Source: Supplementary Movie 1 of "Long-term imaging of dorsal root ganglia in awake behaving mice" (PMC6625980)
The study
The authors clamp a metal mount to the mouse spine and implant a 2-mm glass window over the dorsal root ganglion (DRG) at the fourth lumbar vertebra, which holds the cell bodies of sensory neurons. They then use two-photon microscopy to image these cells in living mice.

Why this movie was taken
It is part of the basic description of DRG neuron activity without applied stimulation. Thy1-GCaMP6s mice express the calcium sensor GCaMP6s in a subset of sensory neurons (shown in grey, brighter when calcium rises; the label is in the cytoplasm of the cell body). A single panel is labelled "Resting awake" at the start and "Anesthesia" at the end; the anaesthetic in the study is ketamine and xylazine. The stated frame rate for calcium imaging is 1.3-1.7 Hz. The printed clock reads 00:00 in the first frame and 01:15 in the last; it probably restarts for the second condition, but this is not stated. Scale bar 50 µm.

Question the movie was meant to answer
How does the calcium signal in individual DRG neuron cell bodies behave over time in the awake resting state and under anaesthesia?

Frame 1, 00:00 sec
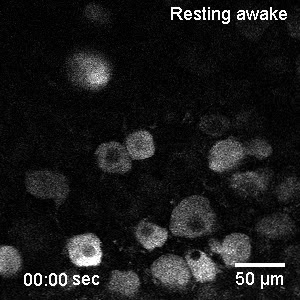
These are the cell bodies of primary sensory neurons in the lumbar DRG, each serving a peripheral territory. They are pseudounipolar: a single stem axon splits, one branch running to the periphery and the other to the spinal cord. The soma has no dendrites and, as known from other work, receives almost no synapses. Satellite glia wrap it, but they are unlabelled here, as are many neurons and most axons, so the dark spaces are not empty tissue. Spikes normally start at peripheral endings, and some invade the soma, where voltage-gated channels admit calcium. GCaMP6s reports this as a rise lasting about a second or more, blurring individual spikes. The experiment asks whether such rises occur without applied stimulation, awake and then under ketamine and xylazine.

The mouse is now awake and resting. About twenty rounded somata, roughly 25 to 45 µm across, are visible, and several have a dark nucleus within labelled cytoplasm, as expected of a sensor kept out of the nucleus. One tapers at an edge, possibly where its stem axon leaves. The neurons differ greatly in brightness, but one frame cannot separate high calcium from strong GCaMP6s expression or a better focal position. Only changes within each cell over time will show activity.

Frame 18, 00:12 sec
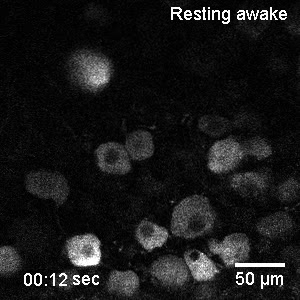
A few sensory neurons are already changing their calcium in the first 12 seconds of awake rest, each on its own course, while most somata hold level. In the touching pair, the neuron without a clear nucleus dims by about a quarter by 3 s, recovers by 8 s, then loses almost half its signal by 11 s and stays low. Its outline stays the same and its neighbour varies by only a few per cent, so falling calcium explains this better than a focal shift. In DRG somata in vivo, the GCaMP6s signal of a single spike decays with a time constant near 0.7 s (PMC5898788), so the earlier bright level was probably kept up by repeated spikes that then slowed or stopped.

The soma cut off by the field edge and the large soma low in the ganglion dim more gradually, each by nearly a third, although the neuron touching the large soma is steady. Slowly falling spike rates would do this, but nothing here shows what their peripheral endings are sensing. The brightest cell holds level, so its strength probably reflects expression, resting calcium or steady firing.

A thin fibre continues from the tapered soma, strengthening the idea that its stem axon leaves there.

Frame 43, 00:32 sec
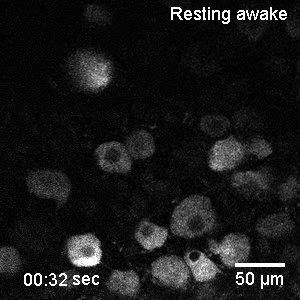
Three or four sensory neurons keep changing their calcium through these 20 seconds of awake rest, slowly and out of step, while most somata hold level. The large soma low in the ganglion reaches its lowest level near 15 s and then brightens by about a third by 29 s, although the neuron touching it does not change. The soma cut off by the field edge falls until about 20 s, rises again near 24 s and 28 s, and drops once more. A faint soma at the upper edge roughly doubles by 30 s, and the large blurred soma below it dims by about a quarter before partly recovering.

Shared tissue movement should change touching cells together, so calcium that follows each neuron's own spiking is the likelier cause. Changes lasting many seconds suggest spike rates that drift up and down, as in an afferent whose ending senses slowly changing stretch or pressure, rather than isolated bursts; that cause is a guess. The faint and blurred somata are less certain, being out of focus.

The dimmed neuron of the touching pair stays low, so its earlier fall was not a brief flicker. Steady cells may still fire too sparsely, or too regularly, to show.

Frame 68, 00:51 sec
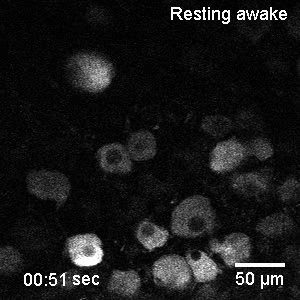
The brightest sensory neuron now raises its calcium: after holding level for about 40 seconds it brightens by some 15 per cent between 0:42 and 0:51. Its outline and nucleus are unchanged, and its cytoplasm is already close to the display limit, so the true rise could be larger. An increase in ongoing firing is a reasonable reading, and it shows that this cell's high signal is not only strong expression.

The large soma low in the ganglion dips slightly near 0:40 and then climbs by more than a quarter, while the neuron touching it stays steady. The soma cut off by the field edge declines slowly, the faint soma at the upper edge falls back to its earlier low level, and the dimmed neuron of the touching pair shows only a small rise near 0:37. These courses do not match one another, which again favours separate calcium signals over a shared shift.

Most somata remain level. The pair's other neuron begins to dim by a few per cent, which is small enough to come from slow focal drift.

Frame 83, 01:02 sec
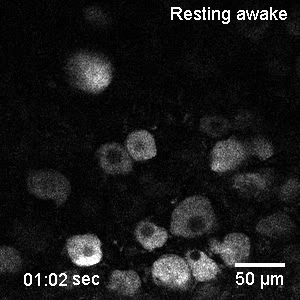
Two sensory neurons now show clear, separate calcium rises. The soma cut off by the field edge is at its dimmest at 0:54, about doubles by 0:57 and is almost back down by 1:01. The dim neuron of the touching pair then more than doubles within about 1.5 seconds, between 1:00 and 1:02. It brightens across the whole cytoplasm, with outline and darker centre in place, and its neighbour does not brighten, so calcium entry explains this better than tissue movement. A run of spikes from the peripheral ending probably invaded each soma and opened calcium channels; neither spikes nor trigger is visible. That the two rise at different times fits each neuron reporting its own territory.

The large soma low in the ganglion climbs by another quarter and reaches its highest level so far at 1:02, nearly double its low near 15 s. That slow build-up beside a steady touching neighbour is too large for focus alone and suggests a rising spike rate. The brightest neuron peaks near 0:53 and returns to its earlier level by 1:02, completing a slow rise and fall of its own.

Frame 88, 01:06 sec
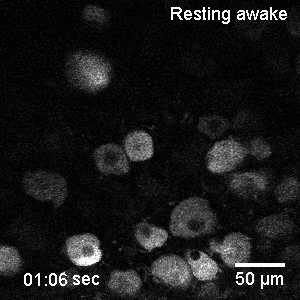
The neuron of the touching pair that brightened at 1:02 keeps its calcium raised, sagging only slightly by 1:05 and climbing again by 1:06, while its partner stays dim. A short burst should have faded by now, given that the signal of a single spike decays in about a second in these somata (PMC5898788). Continued firing is therefore the likeliest reading, as in a slowly adapting afferent under steady stretch or pressure, though the stimulus is unseen.

The large soma low in the ganglion does the opposite, losing about a quarter of its signal from 1:02, while the adjoining neuron with the small dark nucleus stays bright. The soma cut off by the field edge nearly doubles over the same four seconds, in steps rather than one jump, a second rise after the one at 0:57. The faint soma at the upper edge also brightens. Cells moving in opposite directions at the same moment fit independent spike rates.

A small tissue movement near 1:06 shifts several outlines, so the last part of the edge soma's rise is less certain than its gradual start.

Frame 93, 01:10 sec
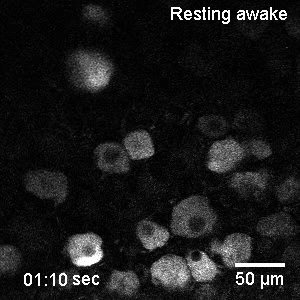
The raised neuron of the touching pair reaches a new calcium peak at about 1:07, nearly half as bright again as at 1:02, then loses about a quarter by 1:10 and stays well above its earlier dim level. A second climb on top of the first favours renewed firing over slow clearance of a single load. The faint soma at the upper edge peaks within the same second, at about three times its level near 0:52, and then fades only a little; it is out of focus, so this is less secure.

The soma cut off by the field edge falls from its 1:06 peak, losing most of the rise within about two seconds, and stays low to 1:10. That speed is compatible with GCaMP6s in these somata, so pumps and mitochondrial uptake lowering calcium once firing slowed is the likely cause, with movement at the peak possibly exaggerating it.

The large soma low in the ganglion brightens again from about 1:08, so its signal fluctuates rather than simply recovering. Two cells peaking together near 1:07 could share a stimulus, but the others follow different courses and most neurons keep their levels.

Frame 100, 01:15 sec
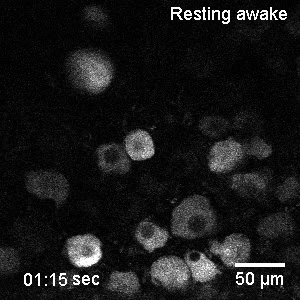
The raised neuron of the touching pair dips again to about 1:13 and then brightens by nearly half by 1:15, its third climb since 1:00. Repeated rises without a return to the earlier dim level suggest an afferent that keeps firing at a varying rate. Its partner and the other somata near it do not brighten with it, so a focal shift is an unlikely cause.

The soma cut off by the field edge continues to fall and ends at about two fifths of its 1:06 peak, as expected if its firing has slowed. The apparent flash of this soma at 1:11 is not a calcium event, because that single frame repeats the movie's first frame.

The large soma low in the ganglion stays high and eases slightly, and the faint soma at the upper edge settles at a lower but still raised level. Over the awake period, calcium has therefore fluctuated in about six of some twenty visible somata, over seconds to tens of seconds and mostly out of step, while the rest have stayed nearly level. In awake mice imaged the same way, about 14 per cent of L4 DRG neurons were spontaneously active (PMC11058805), so this field is on the lively side.

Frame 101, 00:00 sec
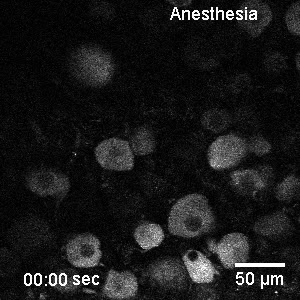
The mouse is now under ketamine and xylazine, and the clock has restarted, so an unknown gap separates this recording from the awake one. The neurons that fluctuated most when awake now start low. The brightest awake neuron has lost about half its signal although its outline and nucleus remain sharp, the neuron of the touching pair is back near its quiet awake level, and the soma cut off by the field edge has almost vanished. Most cells that had been steady, including the neuron with the small dark nucleus, are as bright as before or slightly brighter, so weaker illumination is not the cause. Lower calcium because ongoing spiking has stopped fits this pattern.

Focus is the main alternative. The plane is slightly different: the small neuron beside the large central soma no longer shows its nucleus, the large soma low in the ganglion is blurred, and somata appear at the upper edge. The brightest neuron, still sharp, is the safest case.

Since DRG somata receive almost no synapses, anaesthesia would probably act largely indirectly, by relaxing muscle and stilling the peripheral endings, though xylazine could also act on the neurons' own α2 receptors.

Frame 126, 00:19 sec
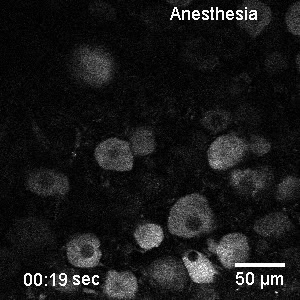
The sensory neurons hold almost steady calcium through the first 19 seconds under ketamine and xylazine. Most somata vary by only a few per cent, including the brightest awake neuron and the large soma low in the ganglion, both of which had drifted widely when awake. The exception is the formerly active neuron of the touching pair, which rises by about a third by 0:05, is back by 0:07 and rises again to a similar height near 0:15. Its partner does not change, so this is probably a small calcium signal from sparse firing, though its soft edge leaves a focal contribution possible.

The neuron with the small dark nucleus stays bright without clear transients, as it did awake, which fits strong GCaMP6s expression or raised resting calcium, though steady firing is not excluded.

The ganglion is also steadier than when awake, with somata and nuclei keeping nearly the same outlines. Relaxed muscle probably moves both the ganglion and the peripheral endings less, which would remove one source of firing. The loss of slow fluctuations, more than the absence of large transients, is what distinguishes this state so far.

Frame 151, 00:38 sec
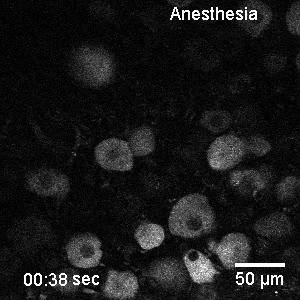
The sensory neurons remain nearly level, bringing the stretch under ketamine and xylazine without a large calcium rise to about 38 seconds. The large soma low in the ganglion, the brightest awake neuron and the blurred large soma, which had all fluctuated awake over a span this long, now vary by only a few per cent. Only the neuron of the touching pair still wavers, falling slightly near 0:28 and recovering by 0:36, with changes far smaller than its awake rises. This fits little spike-driven calcium entry, probably because relaxed muscle leaves the peripheral endings largely unstimulated. In similarly prepared mice, ketamine and xylazine also cut the share of spontaneously active L4 neurons from about 15 to 4 per cent (PMC11058805).

Movement is small: the somata shift together by less than a micrometre, probably with breathing, without changing brightness. One soma to the side of the large central neuron keeps bright grains in its cytoplasm. Their persistence suggests lipofuscin autofluorescence or clumped sensor rather than calcium signals, though that is a guess.

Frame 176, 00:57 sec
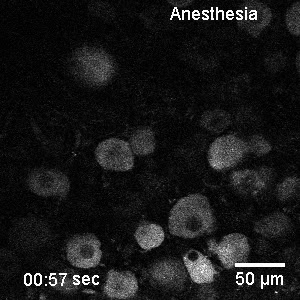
One sensory neuron fires under ketamine and xylazine, giving the first large calcium event of this condition. A soma about 35 µm across, between the touching pair and the large central neuron, is almost invisible at 0:40, appears within a single frame at 0:41 and has mostly faded by 0:44. The surrounding somata keep their outlines and brightness, so brief calcium entry is much likelier than a focal shift. The abrupt rise and smooth decay, with a time constant of roughly two seconds, look like one spike or a short burst invading the soma, from its peripheral ending or a spontaneous discharge, followed by clearance. Anaesthesia therefore does not abolish activity in the ganglion. The event also shows that a labelled neuron can be hidden at rest by its low GCaMP6s signal, so counting visible somata underestimates the neurons being sampled.

The neuron of the touching pair still wavers, rising modestly to about 0:54 and falling again. The other neurons show no clear transient to 0:57. Nearly all somata brighten together for one frame at 0:53, which is too uniform to be calcium, and several have dimmed slightly since the start of anaesthesia, probably with focal drift or bleaching.

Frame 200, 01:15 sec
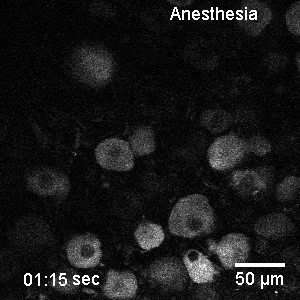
The sensory neurons end the recording with nearly level calcium and no large transient from 0:57 to 1:15. The neuron that fired near 0:41 stays almost invisible, so its event looks isolated rather than the start of repetitive firing. The neuron of the touching pair dips until about 1:05 and then recovers by about half, without its partner changing, so some sparse firing probably continues there. The grains in the soma beside the large central neuron persist, which supports stable structures over calcium signals.

The two conditions differ mainly in the slow behaviour of single cells. Awake, about six somata drifted or rose over seconds to tens of seconds, mostly out of step. Under ketamine and xylazine, the same cells sat lower than their awake highs and, apart from the touching-pair neuron, hardly varied, while most cells that had been steady kept similar levels. Less input from peripheral endings, as muscle relaxes and movement stops, would explain this. It fits lower spontaneous activity, but one animal, a changed focal plane and no recovery period prevent a firm conclusion, and the isolated event shows that firing is not fully blocked.

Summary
Sensory neurons in the lumbar DRG carry spikes from peripheral endings to the spinal cord, and spikes that invade the soma admit calcium, which GCaMP6s reports. Awake, most somata held steady, but calcium fluctuated in about six of some twenty. One neuron of a touching pair lost almost half its signal between 8 and 11 s, more than doubled at 1:02 and stayed raised, with repeated climbs, to 1:15. A soma at the field edge declined slowly and rose near 0:57 and 1:06; the large soma low in the ganglion nearly doubled between 0:15 and 1:02. Touching neighbours stayed almost level, so calcium explains this better than focus. Under ketamine and xylazine, most of these cells were dimmer and nearly flat, apart from small changes in the touching-pair neuron. One nearly invisible neuron rose at 0:41 and had mostly faded by 0:44. The likely logic is that each neuron follows input from its own territory, some of which persists at rest when awake.

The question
The movie answers this largely. Awake, most somata are nearly constant, while a minority fluctuate over seconds to tens of seconds, mostly out of step; 0:00 to 0:12 and 0:51 to 1:15 show this best. Under anaesthesia the fluctuations are much smaller, and 0:38 to 0:44 shows the one large event. This fits lower spontaneous activity, and in similarly prepared mice ketamine and xylazine cut the share of spontaneously active L4 neurons from about 15 to 4 per cent (PMC11058805). The movie alone cannot prove it, with one animal, different focal planes and no recovery. Steady brightness also does not exclude isolated spikes or constant firing.

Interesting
First, the neuron active at 0:41 under anaesthesia was almost invisible before and after. Some labelled neurons probably have too little resting signal to be counted, so visible somata underestimate the sample. I am fairly confident; a calcium-independent red label in the same neurons would test it.

Second, the brightest awake neuron rose and fell by about 15 per cent near 0:53 and was half as bright throughout anaesthesia, while the steady neuron with the small dark nucleus stayed bright. It could be a tonic afferent, such as a proprioceptor, losing drive as muscle relaxes. Confidence is moderate that its calcium fell, because the plane changed, and low on its identity. Imaging stacks through induction and recovery, with muscle recording and proprioceptor markers, would test this.

Third, the awake rises were slow and sustained, although the GCaMP6s signal of a single spike decays in about a second in these somata (PMC5898788). Spike rates that drift with posture, muscle tone or skin contact could produce them, or spontaneous discharge. Confidence is fairly high that calcium changed and low on the cause. Faster imaging of whole somata with hindlimb video, before and after peripheral nerve block, would separate these.

